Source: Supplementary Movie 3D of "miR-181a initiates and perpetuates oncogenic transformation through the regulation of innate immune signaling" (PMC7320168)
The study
The authors stably overexpress miR-181a in patient-derived fallopian tube secretory cells that are immortalised (hTERT, TP53 knockdown, mutant CDK4) but not transformed. They compare these with cells carrying a scrambled control, or miR-181a plus an antagomiR, and test what miR-181a does to the cells.

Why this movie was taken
It is part of the live imaging of cell division and of the fate of daughter cells. The cells are FT237 overexpressing miR-181a (pmiR-181a). Green is H2B-GFP, a histone label that marks chromatin, delivered with a BacMam reagent. This is the merged version: green over a grey image of the cells, probably transmitted light (the paper does not say). Single panel, inverted microscope, one image every 2 min; the printed clock (h:min:s) runs from 0 to 4 h 18 min. No scale is given.

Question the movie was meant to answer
How does the chromatin behave if a miR-181a-overexpressing cell divides, and what do the resulting nuclei look like?

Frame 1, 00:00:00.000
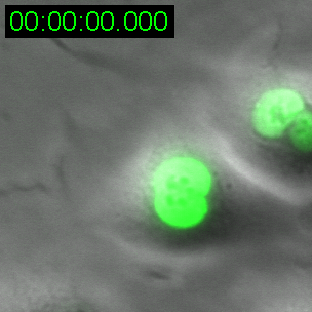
These are secretory epithelial cells from the fallopian tube lining, spread flat on a dish and forced to overexpress miR-181a, a small RNA that represses target mRNAs. H2B-GFP is built into nucleosomes, so it follows the DNA. Normally a cell replicates its chromosomes once, condenses them, attaches sister chromatids to opposite spindle poles, separates them and splits its cytoplasm, leaving two cells with one smooth nucleus each. In these cells mutant CDK4 favours entry into the cycle, and TP53 knockdown weakens the arrest that often follows a faulty division. An abnormal nucleus could therefore persist and divide again. The movie asks whether miR-181a cells segregate their chromatin cleanly.

The central cell is in interphase: H2B-GFP fills a sharply bounded nuclear area without visible condensed chromosomes, and the dark spots there, which come from the grey transmitted image, are probably nucleoli, which disassemble in mitosis. The cell is also still spread rather than rounded. Its chromatin is already unusual, forming two broad lobes that meet at a notch. This could be one deeply indented nucleus or two nuclei pressed together or overlapping, perhaps after an earlier failed cytokinesis; the saturated signal hides any boundary between them. The neighbour also has an indented nucleus with a second one against it. H2B-GFP recorded alone (Movie 3C, the same cells) shows these two equally bright, the second looking dimmer here only because it lies over dark cytoplasm. Whether they share a cell is unclear.

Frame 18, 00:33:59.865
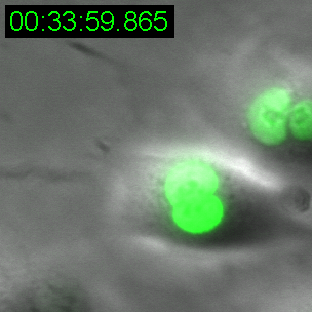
The central cell probably has two nuclei and is probably entering prophase, though no chromosomes have separated. Over the first half hour the two H2B-GFP lobes shift slowly against each other. A second notch opens opposite the first, and each lobe becomes rounder while keeping its own dark, nucleolus-like spots. This favours two nuclei pressed together or overlapping over one indented nucleus, although a narrow bridge between them could be hidden.

The chromatin is beginning to condense. In H2B-GFP recorded alone (Movie 3C), both lobes are even at first, then become patchy at their rims from about 26 min. In the last six minutes the lobes slide further out of line, the nucleolar spots fade, and the cell's margins draw in and become brighter and steeper. Chromosome condensation, nucleolar disassembly and early rounding in both lobes at once fit prophase better than nuclear rotation or ordinary cell contraction. The smooth nuclear outlines show that the envelopes have probably not broken down.

The neighbour's second nucleus also moves around its partner, so those two are separate bodies. Their chromatin is still even, as in interphase.

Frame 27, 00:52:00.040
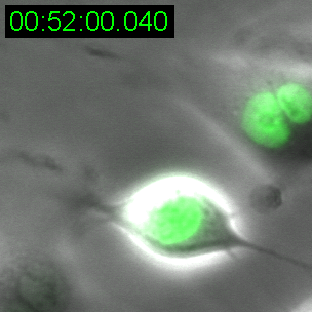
The central cell has entered mitosis and is now probably in prometaphase, with the chromatin of both lobes gathered into one mass. The lobes are still smooth in outline at 36 min. By 40 min both have jagged, knobbly edges, and between 38 and 42 min the area of the chromatin shrinks by more than a third. Envelope breakdown in these minutes would explain this: condensed chromosomes lose their boundary and one spindle apparatus, bipolar or not, can draw them together. H2B-GFP recorded alone (Movie 3C) still shows one notch between the two groups at 44–48 min, narrowing by 52 min, so the sets are pooled gradually. If there were two nuclei, shared cytoplasmic Cdk1–cyclin B would drive them in together, and a later division would segregate a pooled, probably excess chromosome set.

The cell also rounds up, its body shortening and thickening while thin retraction fibres keep it anchored. This confirms the prophase of the last note.

No metaphase plate is visible. A speck beside the mass has no matching spot in H2B-GFP alone, so it is not a stray chromosome. The neighbour's nuclei keep smooth outlines and even chromatin, so they are still in interphase or at most in very early prophase.

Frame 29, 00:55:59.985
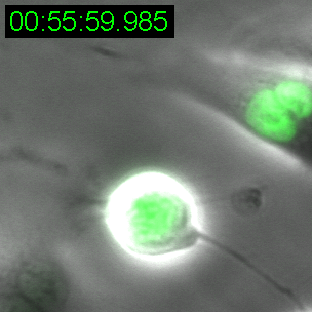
The central cell completes its mitotic rounding, mostly in one quick step. It shortens only a little by 54 min; in the next two minutes its tapered ends collapse, and it becomes nearly spherical, moving away from the long retraction fibre that still tethers it. In other cells, Cdk1–cyclin B1 triggers loss of the integrin activator kindlin, and with it focal adhesions (PMC9106588), while RhoA-driven myosin tightens the cortex and osmotic pressure pushes outward. The same process here would give the spindle room to capture and align chromosomes.

The chromatin changes little meanwhile. H2B-GFP recorded alone (Movie 3C) shows one compact mass with a ragged edge, as it has since the envelope broke down near 40 min. The streaky clumps that appear inside it come from the grey transmitted image, so they cannot be read directly as chromosomes. Prometaphase fits best, since neither a plate nor separating chromosomes are visible.

The neighbour now starts prophase too: its two overlapping nuclei keep smooth outlines, but from 54 min their H2B-GFP becomes granular in both at once. This suggests that they share one cytoplasm and one mitotic signal.

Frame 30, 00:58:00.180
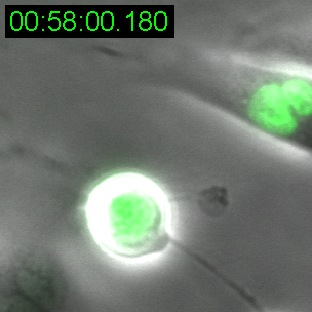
The central cell stays in prometaphase, now almost free of the dish. Its body finishes rounding and shifts by about a quarter of its diameter away from the long tether. The neighbour's nuclei do not move that way, so this is not stage drift. The tether's thickened stretch travels with the cell, and the dark body beside the cell moves the same way and ends up closer to it. With few adhesions left, cortical tension probably reels in this slack material, or the fibres on the opposite side pull harder, but medium flow could also push a loosely held cell.

The H2B-GFP mass remains one compact clump with a few knobs at its edge. Condensed chromosomes not yet aligned would look like this, although a plate seen nearly face-on cannot be excluded. Unattached kinetochores, if any remain, would keep the spindle checkpoint active and delay anaphase; no chromosomes have separated.

The neighbour's two nuclei keep smooth outlines, but their chromatin grows more granular as the cell's margins become brighter and steeper, so its prophase continues.

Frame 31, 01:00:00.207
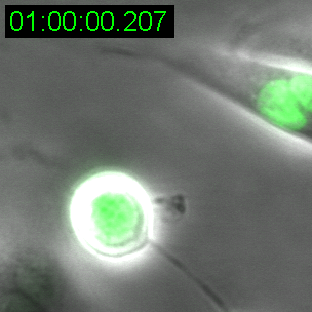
The central cell remains in mitosis with its chromosomes unseparated, so prometaphase still fits best. The H2B-GFP mass keeps its size, and in H2B-GFP recorded alone (Movie 3C) its edge changes, with a small knob now sticking out on one side. A condensed chromosome still being captured and moved by spindle microtubules would do this, but a small roll of the loose cell could too. No plate is recognisable, although one lying nearly face-on would be hard to tell apart.

The cell shifts again by about a fifth of its diameter. The tether's outer stretch and the dark body move the same way about twice as far, the tether swinging sideways rather than just shortening. This weakens my earlier reeling-in explanation: these structures are probably loosely attached, and relaxing tension, a moving far anchor or medium flow could carry them.

The neighbour is deep in prophase: thread-like condensed chromatin now fills both of its nuclei, still within smooth outlines. Its nuclei move away from the central cell as the cytoplasm behind them narrows, probably because the cell is drawing in its margins as it starts to round up.

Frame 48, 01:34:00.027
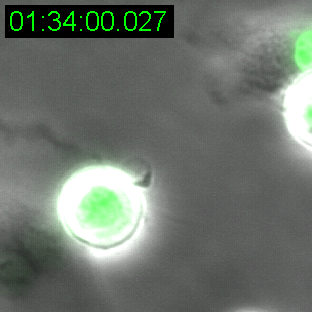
The central cell is still in mitosis 38 minutes after it rounded up, having gathered its last stray chromosomes. In H2B-GFP recorded alone (Movie 3C), small bodies stand out from the main mass from about 62 min, most clearly at 66–76 min, and rejoin it by 78 min. These are probably late-congressing chromosomes. By 94 min the mass is a compact oval, about 1.3 times longer than wide, perhaps a thick metaphase plate seen at an angle. Unattached or wrongly attached kinetochores would keep the checkpoint on and block anaphase. A pooled chromosome set or extra centrosomes could prolong this, but that is a guess, and the wait alone does not prove an error.

The long tether swings, shortens and is lost from view by 88 min, probably after detaching and retracting, while the cell stays round.

The neighbour also enters mitosis. Its chromatin edge turns knobbly at about 64–66 min, as envelopes break down, and its two nuclei become one condensed mass. They therefore most likely shared one cell, so this neighbour was probably binucleate too. It rounds up between 66 and 72 min, leaving retraction fibres. The smooth interphase nucleus that now appears beside it belongs to another, spread cell.

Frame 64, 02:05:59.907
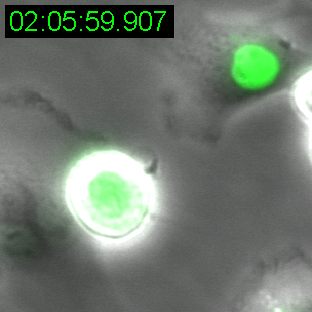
The central cell has just entered anaphase, 70 minutes after rounding up. H2B-GFP recorded alone (Movie 3C) shows one oval mass through this interval, narrowing by 122 min to a bar about 1.6 times longer than wide, as expected of a metaphase plate. It is still single at 124 min. At 126 min there are two sets, pulling apart at right angles to that bar, with chromatin still strung between them. The checkpoint has therefore been satisfied or overridden. The broad, streaky mass in the merged view and the cell's slightly oval outline are this split seen through the halo. Chromatin left between the sets suggests lagging chromosomes or a bridge.

The neighbour has divided first. Its visible chromatin separates at about 104–106 min, the cell is pinched at 110 min and forms two bodies by 116 min, roughly 40 minutes after its envelopes broke down, against about 85 in the central cell. Because the neighbour also seemed to have two nuclei, binucleation alone does not explain the central cell's delay. General imaging stress is also less likely, though one neighbour is weak evidence. The neighbour's daughters are too near the edge of view to judge segregation.

The adjacent spread cell's nucleus stays in interphase, smooth and with nucleolus-like spots, but a faint H2B-GFP speck lies beside it, perhaps a tiny micronucleus.

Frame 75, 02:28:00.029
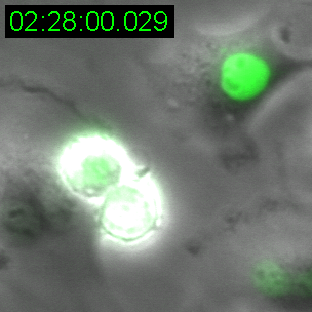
The central cell completes anaphase and splits in two, leaving chromatin trailing between the daughters. In H2B-GFP recorded alone (Movie 3C), the two sets move well apart by 128 min with a thin, beaded strand spanning the gap. By 130 min the strand is drawn into two tapering points that almost meet, and by 132 min it has parted. One daughter keeps a short tapered tip with a small speck beyond it; the other keeps a longer spike. These are probably lagging chromosomes or a stretched bridge that broke or slipped free as the furrow closed. Wrongly attached kinetochores or entangled chromatids could cause either.

The furrow begins at 128 min, is deep by 130 min and leaves two rounded bodies by 134 min, about 74 minutes after rounding, against roughly 40 in the neighbour. Large blebs at the outer pole of one daughter at 130 min, then small ones around both, fade by 148 min. In other cells polar blebs release pressure as the actomyosin ring squeezes the cytoplasm; the later calm suggests the cortex is settling.

Only two bodies form, so cleavage was bipolar. Glare hides one daughter's chromatin in the merged view, but H2B-GFP alone shows two compact masses of nearly equal area, so most chromatin was shared out. Abscission cannot be judged.

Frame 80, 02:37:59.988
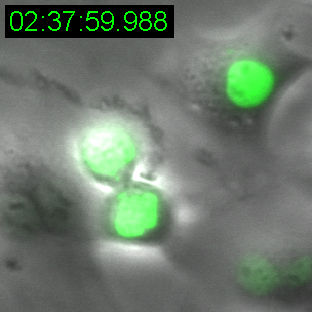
The two daughters are leaving mitosis: they re-adhere and flatten while their nuclei reform, already lobed and with chromatin left outside. The daughter whose chromatin was hidden loses its rounded-cell glare first, by about 154–156 min, and spreads a thin margin with a pointed corner; its sister begins to flatten clearly only by 158 min. Falling Cdk1 activity would allow this, as cortical tension drops and adhesions rebuild.

In H2B-GFP recorded alone (Movie 3C), the flatter daughter's anaphase spike breaks up between 152 and 156 min into two small bodies beside its nucleus, while the sister keeps its tapered tip with a speck beyond it. Trailing chromatin has thus been left outside the main masses and may be wrapped separately. Both main masses are already notched, the sister's as early as its partner's, although glare still hides this in the merged view. An envelope closing around unevenly gathered chromosomes could produce notches, but early nuclei are often irregular before they expand.

The masses cover roughly three quarters and nine tenths of the bystander's interphase nucleus in area, compatible with excess DNA but not a measure of it. A narrow cytoplasmic neck still joins the daughters, so abscission is probably incomplete, but no continuous chromatin bridge is visible.

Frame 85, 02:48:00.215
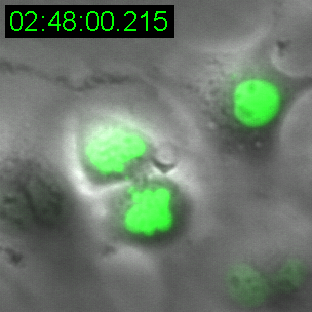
Both daughters continue to spread, and their nuclei expand unevenly, with some chromatin left outside. Each H2B-GFP mass grows by about a fifth in area over these ten minutes, as decondensation, import through a closing envelope and cell flattening would all favour, yet neither smooths out. The flatter daughter's shallow notches deepen until several knobs surround a common core. About 40 minutes after anaphase, this weakens my suggestion of a brief early irregularity and favours chromosomes enclosed in uneven groups.

The sister behaves the same way at the same time: in H2B-GFP recorded alone (Movie 3C), its indentation and side lobes also deepen, although residual glare makes it look smoother in the merged view.

Small H2B-GFP bodies persist near the neck across all these frames, two just off the flatter daughter's nucleus and a speck closer to its sister. They come from the chromatin that trailed in anaphase, so they are probably lagging chromosomes or fragments forming micronuclei, unless thin links to the main masses are out of focus.

A ruffled edge beyond the sister advances outward, probably its actin-driven margin. The daughters still touch at the neck, so abscission remains unresolved.

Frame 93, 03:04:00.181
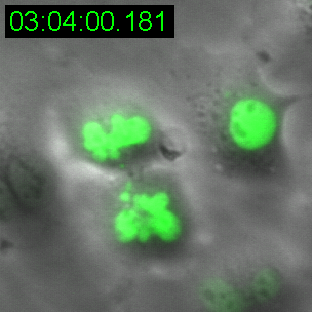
Both daughters are now forming misshapen, multilobed nuclei, so the fault most likely arose in the mitosis they shared. The sister's knobs and deep cleft become plain in the merged view between about 170 and 174 min, as the cell flattens and loses its glare. H2B-GFP recorded alone (Movie 3C) shows that they had been deepening since about 154 min, so the two nuclei deformed together rather than one after the other. The other daughter's lobes spread apart around a dimmer centre, either a hole or thin chromatin. Normally, condensed chromosomes cluster tightly before one envelope encloses them; here scattered or lagging groups were probably wrapped incompletely together, and import and decondensation then swell each lobe. Spreading may also pull the lobes apart, but the lack of smoothing nearly an hour after anaphase argues against a passing stage.

The H2B-GFP bodies near the neck now stand clear of the main nucleus, strengthening the case for micronuclei, and the tiny speck still lies near the sister.

The two nuclei move apart as the daughters spread, with no continuous chromatin bridge visible; abscission is still unresolved. The bystander's nucleus stays compact and smooth-edged.

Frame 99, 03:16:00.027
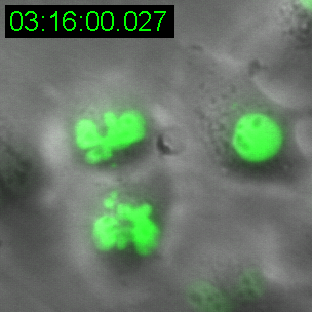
Both daughters keep their fragmented nuclear form as they enter interphase, with lobes becoming more distinct rather than merging. In the sister, the small double lobe facing the other daughter pinches away from the main nucleus from about 190 min, remaining joined by at most a narrow connection; its apparent dim centre is the gap between its two rounded parts. The first daughter's two largest lobes are now rounder, linked across a dim centre by thin strands of H2B-GFP. Separately enclosed chromosome groups that swell as they decondense would do this, though continued flattening could also spread the lobes.

The two small bodies persist and travel with the first daughter's nucleus as it shifts, so they lie in its cytoplasm, as micronuclei would. The sister's speck also persists.

The bright, steep edge between the daughters fades by about 190 min as they flatten. Their neck becomes indistinct, but that does not prove abscission. The bystander's nucleus stays round and smooth.

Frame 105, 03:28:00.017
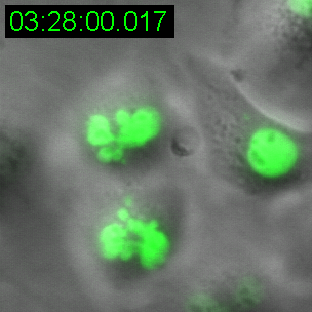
The daughters' nuclei continue to partition in early interphase rather than fuse. In the sister, the broad H2B-GFP link between the two largest lobes narrows and dims, gradually over the 12 minutes, and the paired small lobes facing the other daughter stay distinct, with the tiny speck now lying against them. These lobes are probably chromosome groups with partly or fully separate envelopes, each rounding as import swells it, though thin links could lie out of focus.

The first daughter keeps its large lobes joined around a dim centre. Its two small bodies, almost touching before, now stand clearly apart, which supports two independent micronuclei. The outer one has become dimmer, with about half the peak signal of the inner, perhaps from a focus change, so brightness says little about its DNA content.

The daughters' nuclei move farther apart as the cells keep repositioning, with no chromatin bridge visible between them and abscission still unresolved. The bystander's nucleus also moves, but stays compact with nucleolus-like spots, so cell movement alone does not fragment a nucleus here.

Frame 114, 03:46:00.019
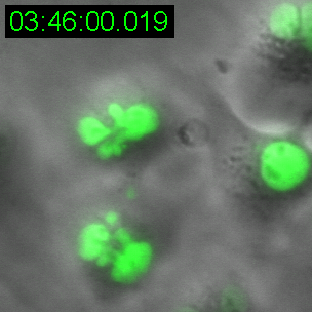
The daughters' nuclear lobes remain physically linked while the cells pull them into new positions. In the sister, the outer large lobe is drawn into a teardrop whose point reaches toward its partner, as expected if a narrow chromatin or nuclear-envelope bridge is under tension. This weakens my suggestion of fully separate envelopes for those two lobes. In the first daughter, one large lobe swings down past the other, mostly by 220 min, and its connecting beads and strands stretch around the dim centre without clearly breaking. Cytoskeletal forces on a flexible, lobed nucleus could do this, though some of it may be rotation.

The inner micronucleus moves with that nucleus, but the dim outer body stays behind, more than doubling their separation. I therefore placed it in the first daughter's cytoplasm too confidently: it may be trapped near the old neck, belong to the sister or lie outside both cells.

The bystander's nucleus moves too, yet stays round and smooth. No continuous bridge joins the daughters, and abscission is unresolved.

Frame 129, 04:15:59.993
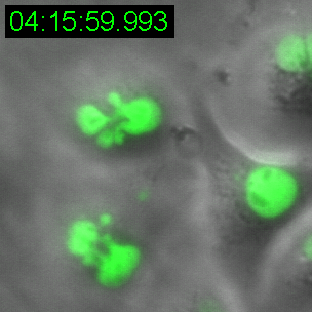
The daughters' nuclei have settled into a lasting multilobed form: about 130 minutes after anaphase, neither has smoothed out. In the sister, the teardrop lobe still points along a thin link to its partner, the lobe on the opposite side from the paired small bodies stands on a stalk, and those bodies look more distinct. In the first daughter, the lobes keep their spacing around the dim centre as the whole nucleus shifts. Chromosome groups held in separate or incompletely joined envelopes would persist like this.

The inner micronucleus stays close to the first daughter's nucleus. The dim outer body drifts the opposite way, making it less likely to belong to that cell.

The bystander's round nucleus moves over half its diameter as a neighbour's margin advances beside it, perhaps pushed or actively migrating. The faint speck that has been beside it since it came into view travels with it, so it is probably a tiny micronucleus, and this cell is not an entirely normal reference.

No bridge is visible and abscission remains unresolved. Because the mother began abnormal, this division alone cannot assign the fault to miR-181a.

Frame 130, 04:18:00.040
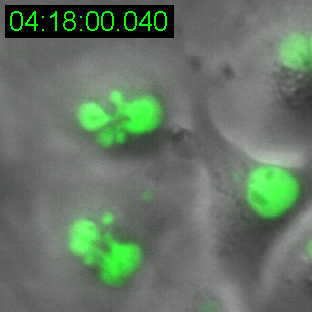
The daughters' nuclei do not visibly change in these last two minutes, so the multilobed form is stable on this timescale and shows no sign of repair. In the sister, the teardrop lobe still points along its thin link to the other large lobe, and the stalked lobe and paired small bodies keep their places. The first daughter's lobes still surround the dim centre, with the inner micronucleus close by.

Nearly everything, including the bystander's nucleus, shifts slightly the same way, so this is probably mostly stage drift. The dim outer body shares that direction, so its cell of origin remains open. The faint speck stays beside the bystander's nucleus, which remains round with nucleolus-like spots.

The movie therefore ends with both daughters in interphase, carrying fragmented nuclei and at least one likely micronucleus. In H2B-GFP recorded alone (Movie 3C), where the signal is no longer saturated, the daughters' totals differ by only about 3%. This argues against a grossly unequal split, but H2B-GFP cannot count chromosomes, so gain or loss of a few would go unseen. Whether abscission finished is also unresolved.

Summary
H2B-GFP follows a secretory cell's chromatin through one division; Movie 3C shows the same cells in H2B-GFP alone, without halo. At 0 min the cell has two rounded chromatin lobes, probably two nuclei. Both condense from about 26 min and lose their envelopes between 38 and 42 min, and the chromosomes gather into one mass. The cell is round by 56 min. Stray chromosomes rejoin the mass by 78 min, and it narrows to a plate-like bar by 122 min. Anaphase begins between 124 and 126 min, about 85 minutes after envelope breakdown, against roughly 40 in a neighbour that also seemed binucleate. Unattached or wrongly attached kinetochores would explain the wait, since they keep the spindle checkpoint on. A thin strand of chromatin joins the separating sets at 126–130 min and parts by 132 min, as a furrow makes two cells. The trailing tips leave small bodies outside the main nuclei. As both nuclei reform, knobs and clefts deepen together from about 154 min and persist to 258 min, as chromosome groups in separate or incompletely joined envelopes would. Abscission was never resolved.

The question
The movie largely answers it. After a prolonged mitosis the cell divides into two, with chromatin lagging or briefly bridging between the sets. Both daughters form multilobed nuclei, and one has a likely micronucleus. The frames at 196 and 258 min show the nuclei clearly; the split at 126–132 min is clear only in Movie 3C, because halo hides it in the merged view. The authors file this movie as a lagging chromosome. A strand that parts could equally be a bridge, and no kinetochore marker distinguishes them. The daughters' total H2B-GFP differs by only about 3%, but gain or loss of a few chromosomes would go unseen. One scrambled-control cell (Movie 1A, a different reporter) cleaved roughly 20 minutes after rounding, against 74 here, and left two single, smooth nuclei. The frame at 0 min shows an already abnormal mother, so one cell of each kind cannot attribute the fault to miR-181a.

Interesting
1. The mother probably had two nuclei, perhaps from earlier failed cytokinesis, yet cleaved into only two bodies. Clustered extra centrosomes could explain bipolar cleavage and lagging chromatin; in cancer cells, multipolar spindles that coalesce misattach kinetochores (PMC2719800). The neighbour also seemed binucleate but divided on a shorter schedule, so two nuclei alone do not explain the delay. I am fairly confident of two nuclei, but the centrosomes are a guess. Image centrin and a membrane marker over two generations, with scrambled and antagomiR controls.

2. Both daughters' large lobes stay linked, and one lobe is drawn into a teardrop by about 226 min. This suggests a flexible nucleus held by chromatin or envelope bridges under cytoskeletal force. The shape is clear, the tension less so. Image lamin and LAP2β in three dimensions, then disrupt LINC complexes or cut a link by laser.

3. The trailing chromatin breaks into small bodies; one stays with a daughter's nucleus while a dimmer one separates from it. In other cells, ruptured micronuclei can be recognised by cGAS (PMC9894866). I think the first is probably a micronucleus; the second is uncertain. The bystander carries a speck too, so micronuclei may be common here. Test with a membrane label, lamin B1, centromere staining and cGAS.

